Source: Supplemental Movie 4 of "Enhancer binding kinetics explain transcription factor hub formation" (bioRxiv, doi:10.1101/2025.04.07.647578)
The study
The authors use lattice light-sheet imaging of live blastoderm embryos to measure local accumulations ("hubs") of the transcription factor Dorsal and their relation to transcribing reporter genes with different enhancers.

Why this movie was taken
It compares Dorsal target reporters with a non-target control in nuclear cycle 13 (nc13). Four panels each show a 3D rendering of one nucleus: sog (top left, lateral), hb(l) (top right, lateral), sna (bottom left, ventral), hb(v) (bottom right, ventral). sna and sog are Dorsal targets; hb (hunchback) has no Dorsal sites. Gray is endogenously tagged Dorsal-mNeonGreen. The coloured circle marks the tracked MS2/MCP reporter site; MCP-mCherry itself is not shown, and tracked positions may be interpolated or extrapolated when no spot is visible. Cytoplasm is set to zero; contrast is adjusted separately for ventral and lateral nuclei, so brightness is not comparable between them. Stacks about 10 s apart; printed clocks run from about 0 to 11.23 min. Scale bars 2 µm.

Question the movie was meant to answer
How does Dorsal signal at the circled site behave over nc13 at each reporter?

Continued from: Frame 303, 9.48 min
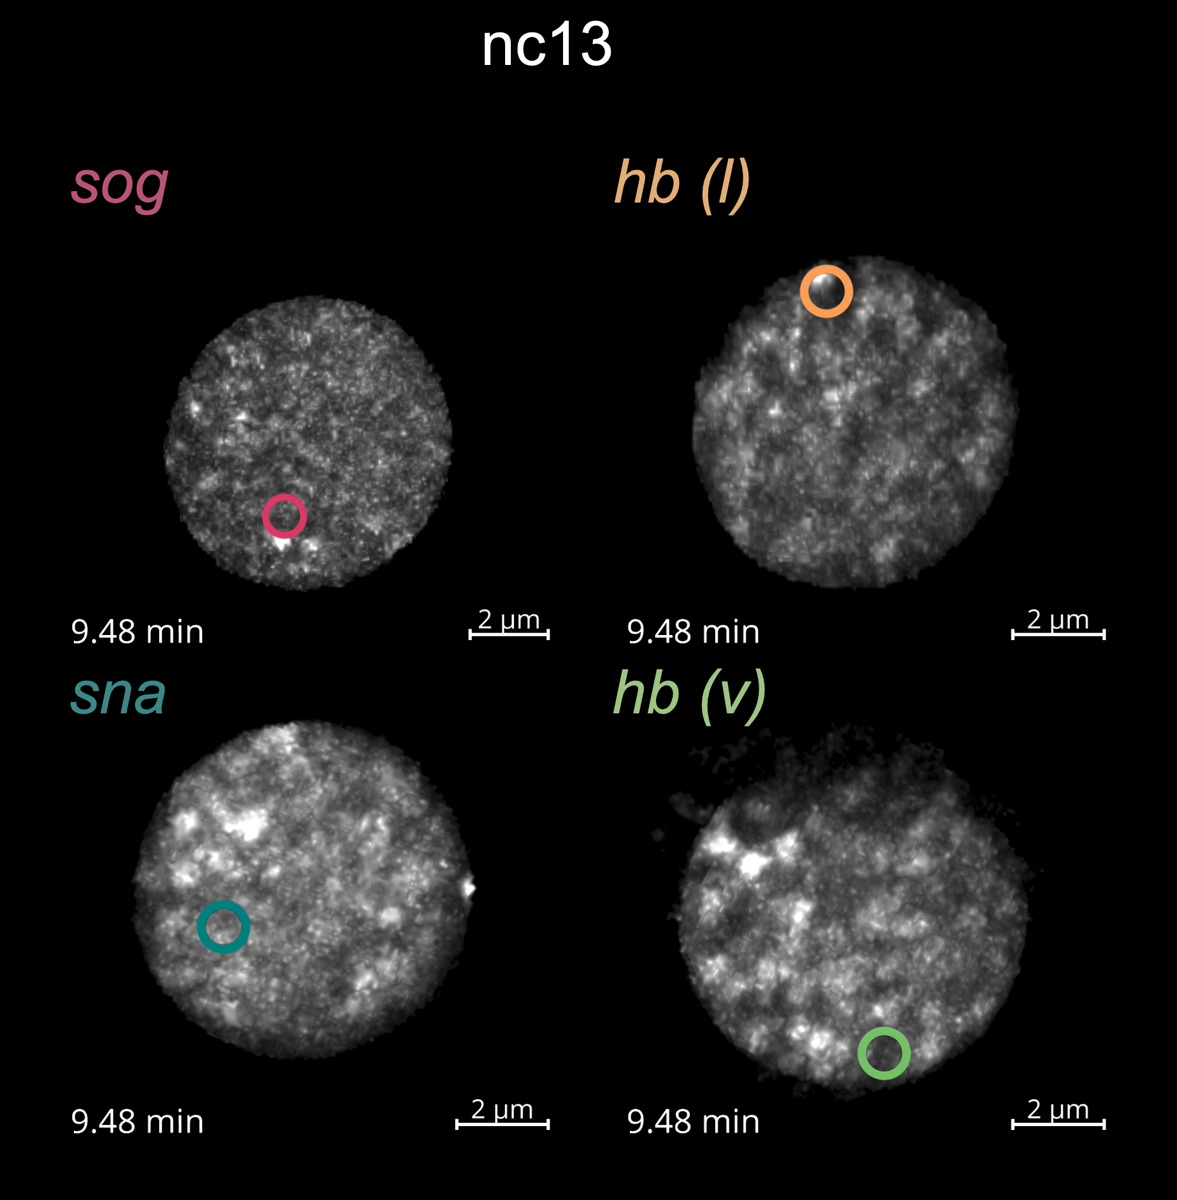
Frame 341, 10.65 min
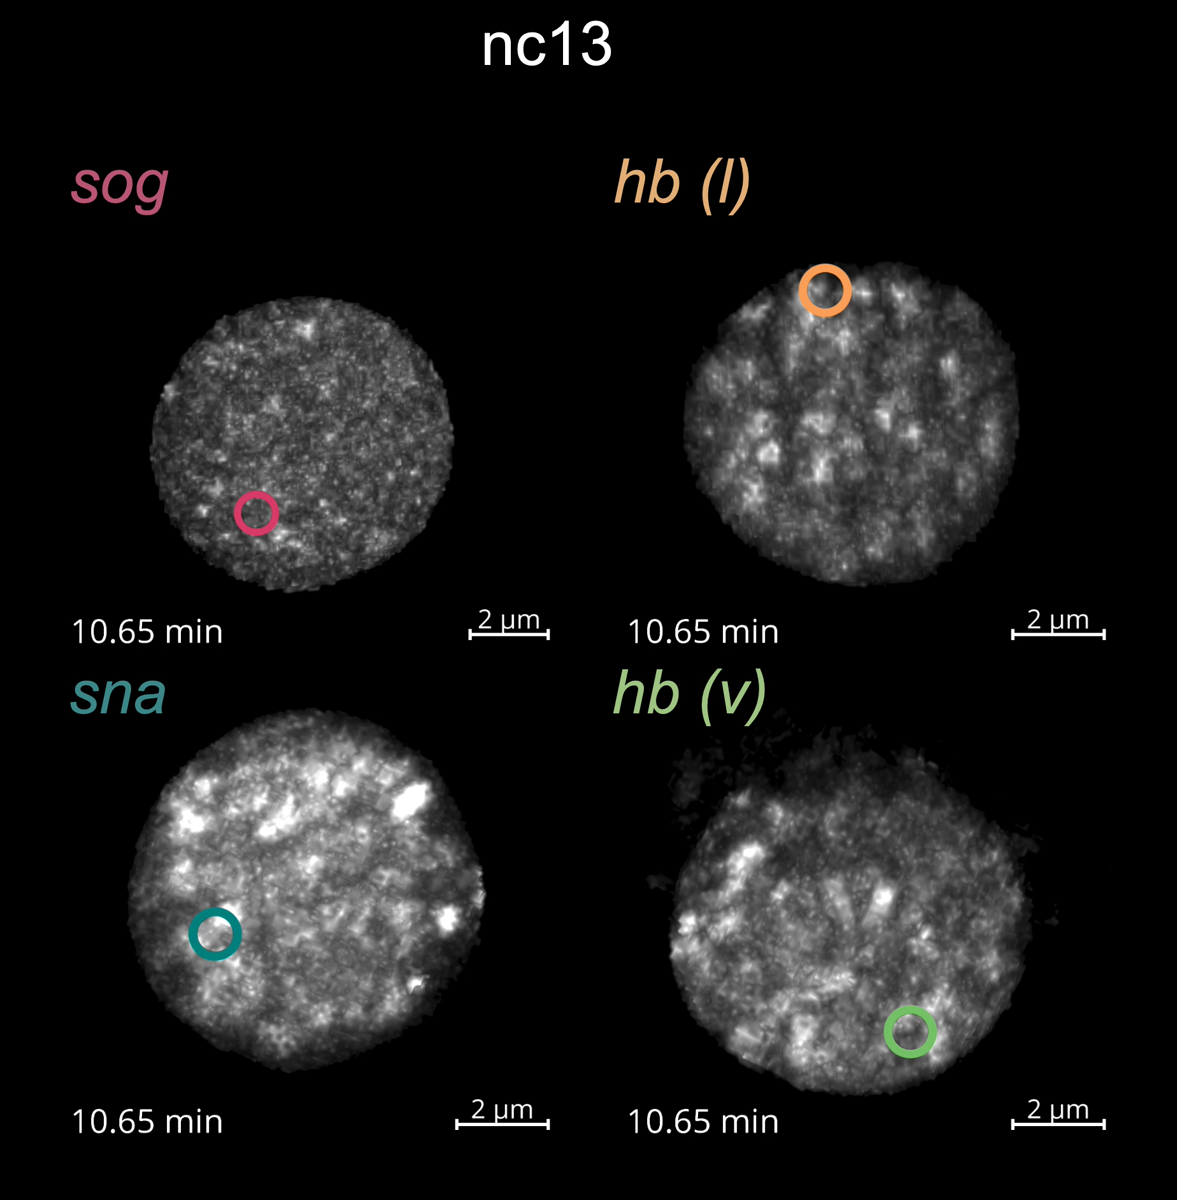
Dorsal returns to the *sna* enhancer after its lull, but the strongest local gain is at a control. The *sna* site is still at its local level at 9.87 min, gains a compact focus on one side by 10.06 min, keeps a bright granule at 10.45 min and is filled with moderate to bright signal at 10.65 min, about 1.4-fold enriched. The decline at 9.48 min was therefore another trough rather than final unbinding at the end of interphase, and recurrence now spans about 6 min. Several larger, brighter accumulations also appear elsewhere in this nucleus, so the site is not its densest; they may be Dorsal at other chromatin or aggregates.

At *hb(l)*, Dorsal builds through three successive stacks, about 1.6 times the local level at 10.06 min, 2.1 times at 10.26 min and 1.7 times at 10.45 min, before fading by 10.65 min. This non-target thus briefly exceeds *sna*, probably through Dorsal on nearby chromatin at the rim or overlap in depth. The *hb(v)* site encloses a bright patch at 10.45 min that has largely faded by the next stack. The *sog* site stays mostly dim, with granules alongside at 10.65 min.

The *sna* and *sog* nuclei enlarge slightly, and all four still retain Dorsal, so none has visibly entered mitosis.

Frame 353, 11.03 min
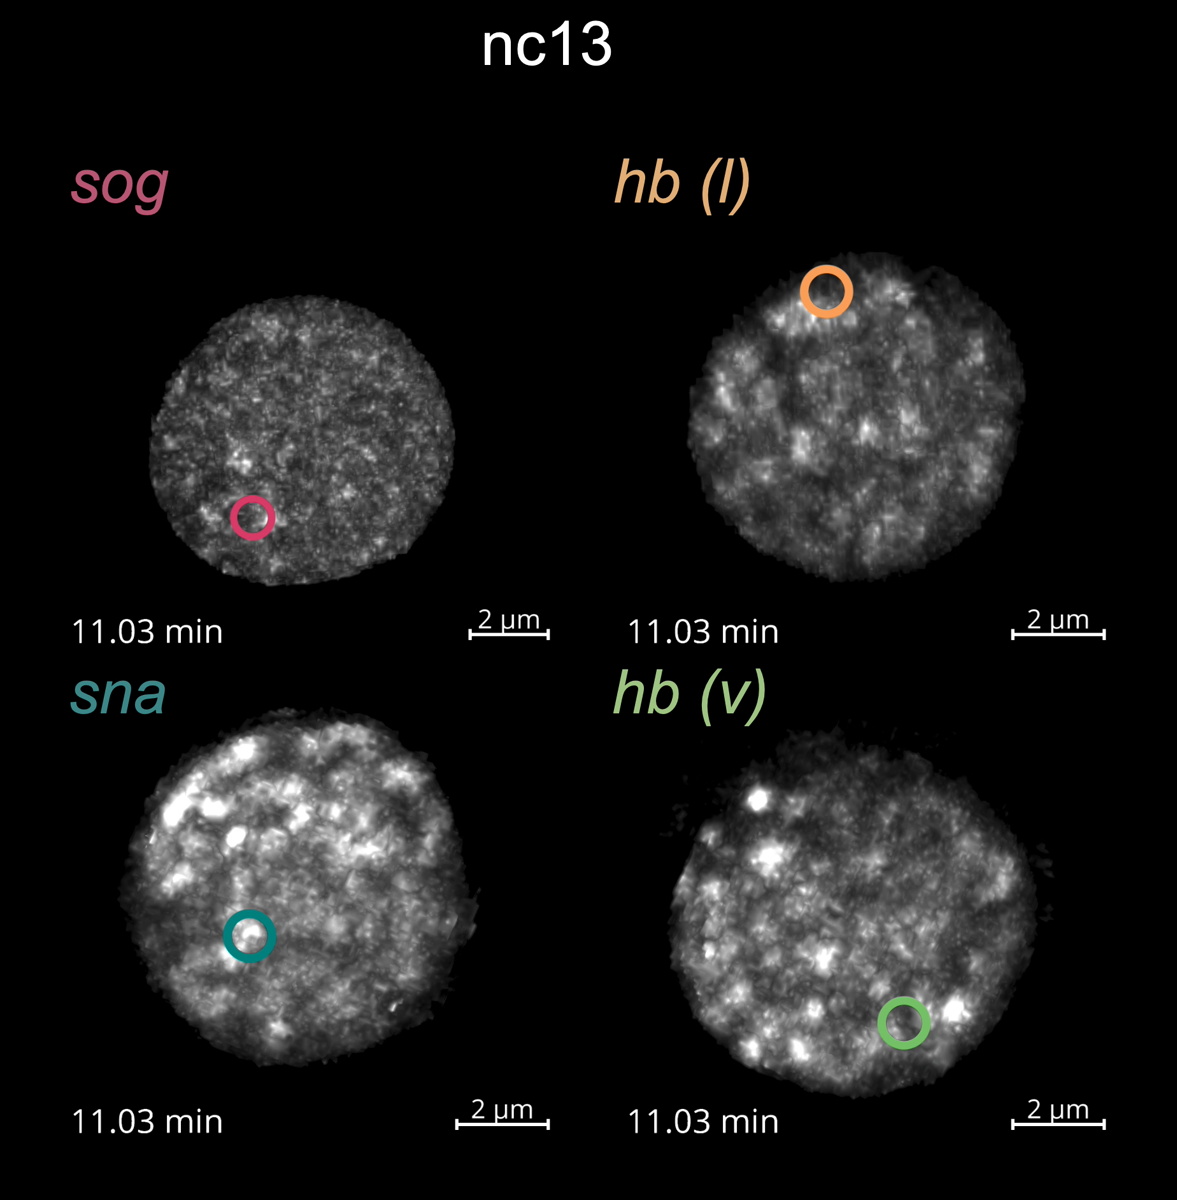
Dorsal builds up again at the *sna* enhancer. The moderate-to-bright signal of 10.65 min becomes a compact, bright patch in the circle by 10.84 min, and a bright focus remains at 11.03 min, standing out from moderate nucleoplasm around it. The tracked site moves inward with this signal, while the large accumulations at the opposite side of the nucleus disappear and others gather elsewhere. Dorsal that stays with the locus while its surroundings rearrange fits renewed binding at the enhancer. Recurrence now spans about 6 min, with troughs, although denser patches still exist in this nucleus.

The controls show mainly proximity. A large, elongated accumulation appears beside the *hb(l)* site at 10.84 min, overlapping it slightly, and has mostly dispersed or left view by 11.03 min, leaving Dorsal at the circle's edge. The *hb(v)* site stays dim as compact foci sharpen across its nucleus, one nearby. The *sog* site holds faint signal, about 1.2 times its local level, at both 10.84 and 11.03 min, with a granule at its margin in the second, probably another weak, brief contact.

All four nuclei still retain Dorsal, with no visible sign of mitosis.

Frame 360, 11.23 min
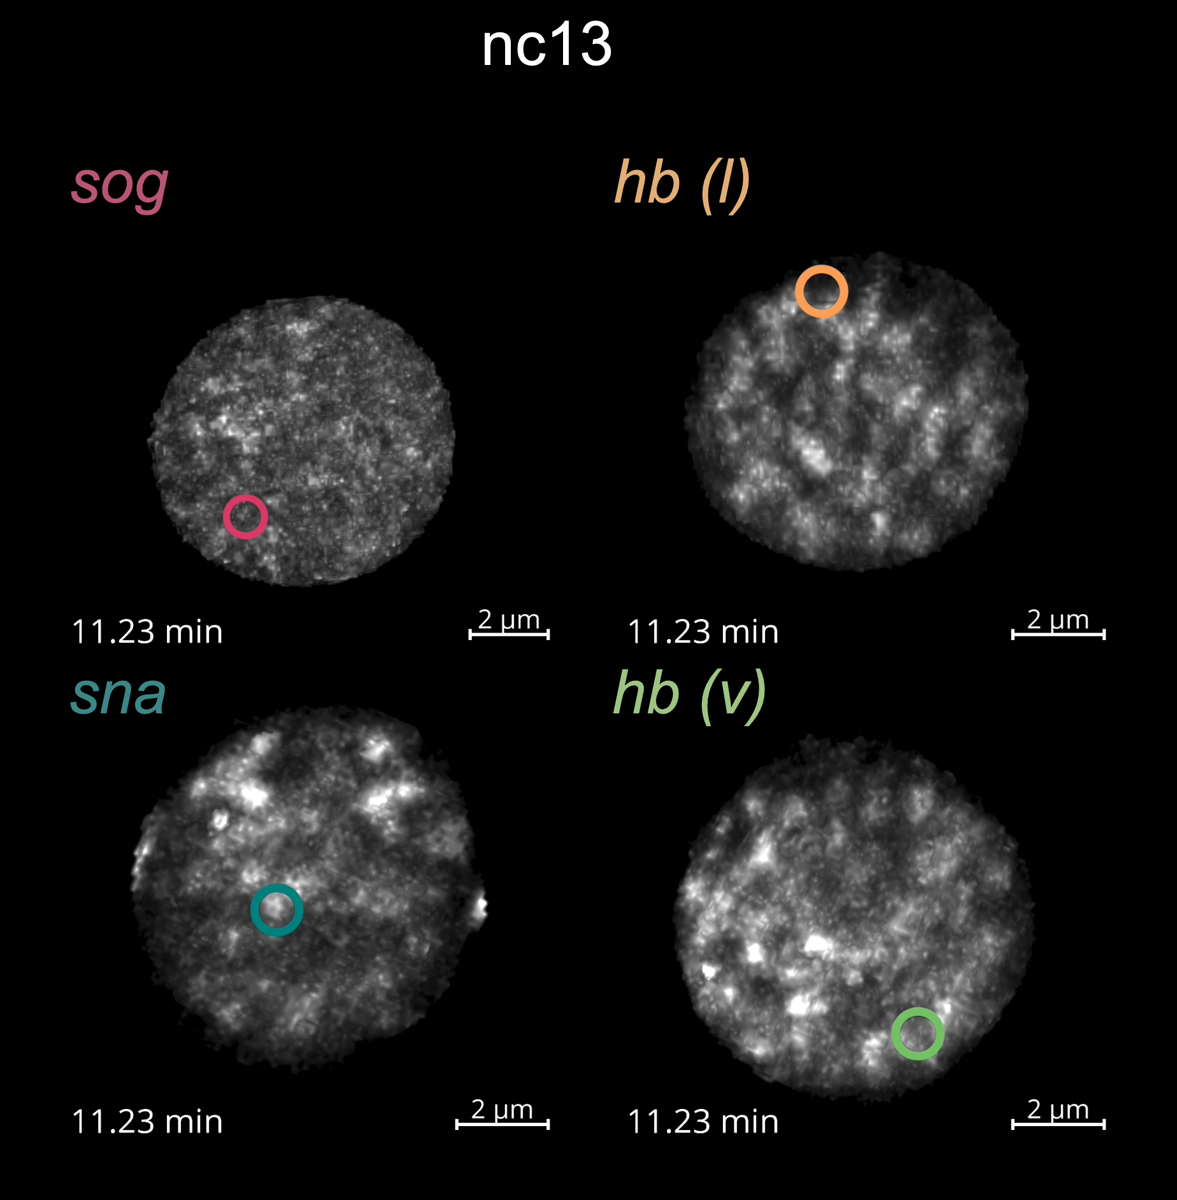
Dorsal at the *sna* enhancer keeps its excess while the whole nucleus dims. The bright focus of 11.03 min is moderate by 11.23 min, but typical nucleoplasm falls by nearly 40% in the same step, so the site remains about 1.5 times its local level and nearly twice the nucleus overall. The large rim accumulation also breaks into separate patches, yet the other three nuclei do not dim. The change therefore belongs to this nucleus rather than to its enhancer; the first loss of Dorsal before mitosis, or nuclear movement out of the imaged volume, could explain it. All four nuclei remain intact in this last stack.

The *sog* site loses its marginal granule and dims, another brief contact. The *hb(l)* site is mostly dim at the nuclear rim, and *hb(v)* gains only moderate signal, flanked by denser patches.

Over nc13, Dorsal is enriched most often at *sna* and meets *sog* only briefly, as expected for a fluctuating hub of short-lived binding. The *hb* encounters, some lasting tens of seconds or more, and one nucleus per reporter mean this movie alone cannot prove target specificity.

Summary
Toll signalling frees Dorsal from Cactus, and nuclei rebuild their Dorsal pool after each mitosis. Early in nc13 the nuclei swell as import and chromatin decondensation continue. The *sna* nucleus brightens about 2.5-fold by 4.65 min and grows from roughly 5 µm to 7.5 µm across by 11.23 min, with most growth in the first half. Inside, Dorsal never spreads evenly: most patches rearrange between stacks about 12 s apart, as expected for brief binding on moving chromatin (Bicoid and Zelda bind for only seconds in this embryo, PMC6307861), although nuclear motion contributes and a few accumulations last minutes.

Dorsal first persists at *sna* from about 4.65 min, is compact at 5.42 min, then rises and falls repeatedly, with peaks near 6.19, 6.97, 7.55, 8.71 and 10.84 to 11.03 min and a clear trough around 9.48 min. At *sog*, Dorsal makes shorter or weaker contacts, such as those at 3.87, 7.55 and 8.32 min. The *hb* sites also meet dense Dorsal: *hb(v)* in most stacks from 1.74 to 3.10 min and again at 4.65 to 5.03 min, and *hb(l)* at 1.94, 6.97, 7.94 and, most strongly, 10.06 to 10.45 min. No nucleus visibly enters mitosis.

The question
The movie answers this partly. From 4.65 min on, the *sna* site averages about 1.26 times nucleoplasm equally far from the rim and outshines four-fifths of it in two thirds of stacks, more than any other place tried around the same nucleus. That fits a fluctuating hub of short-lived binding. Over the same time *hb(l)* averages 1.14, *hb(v)* 1.07 and *sog* 0.97, each bright in only a fifth to a third of stacks. *sna* therefore stands out from its ventral control, but mainly by how often it is enriched: before 4.65 min *hb(v)* was the more enriched, and *hb(l)* reaches a stronger peak (10.26 min). *sog* does not exceed *hb(l)* here, although in the paper's nc14 companion movie it does (about 1.18 against 1.04). One nucleus per reporter, uncertain positions, a flattened depth and no visible MCP spot prevent a firm claim of specificity or a link to transcription.

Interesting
1. Dorsal forms large accumulations away from the reporters, including one in *hb(v)* that keeps its place for about 4 min (6.39 to 10.45 min) at more than twice typical nuclear signal. They could be Dorsal at clustered endogenous targets, on other accessible chromatin, or aggregates. Their presence is clear, their identity unknown. DNA FISH, or imaging a DNA-binding mutant of Dorsal, would help.

2. The *sna* site lies within about 0.7 µm of the nuclear rim until 4.65 min and over 2 µm inside by 11.23 min. The locus may relocate as it becomes active, but confidence is low: its early position barely changes, so it is probably extrapolated, and nuclear rotation could mimic inward movement. The *hb(l)* site moves the other way, toward the rim. A transcription-independent DNA tag plus a nuclear-envelope marker would test this.

3. Typical Dorsal signal falls by about a quarter to a third in the *sog*, *hb(l)* and *sna* nuclei between about 4 min and 11 min, and less in *hb(v)*. In *sog*, granules dim while their contrast with the nucleoplasm changes little. Growth from 6.6 to 7.4 µm raises a sphere's volume about 1.4-fold, so dilution without net import could explain the *sog* decline; photobleaching or export is equally plausible. I am moderately sure of the change, not its cause. Bleach-corrected total intensity through nc13 would separate these.

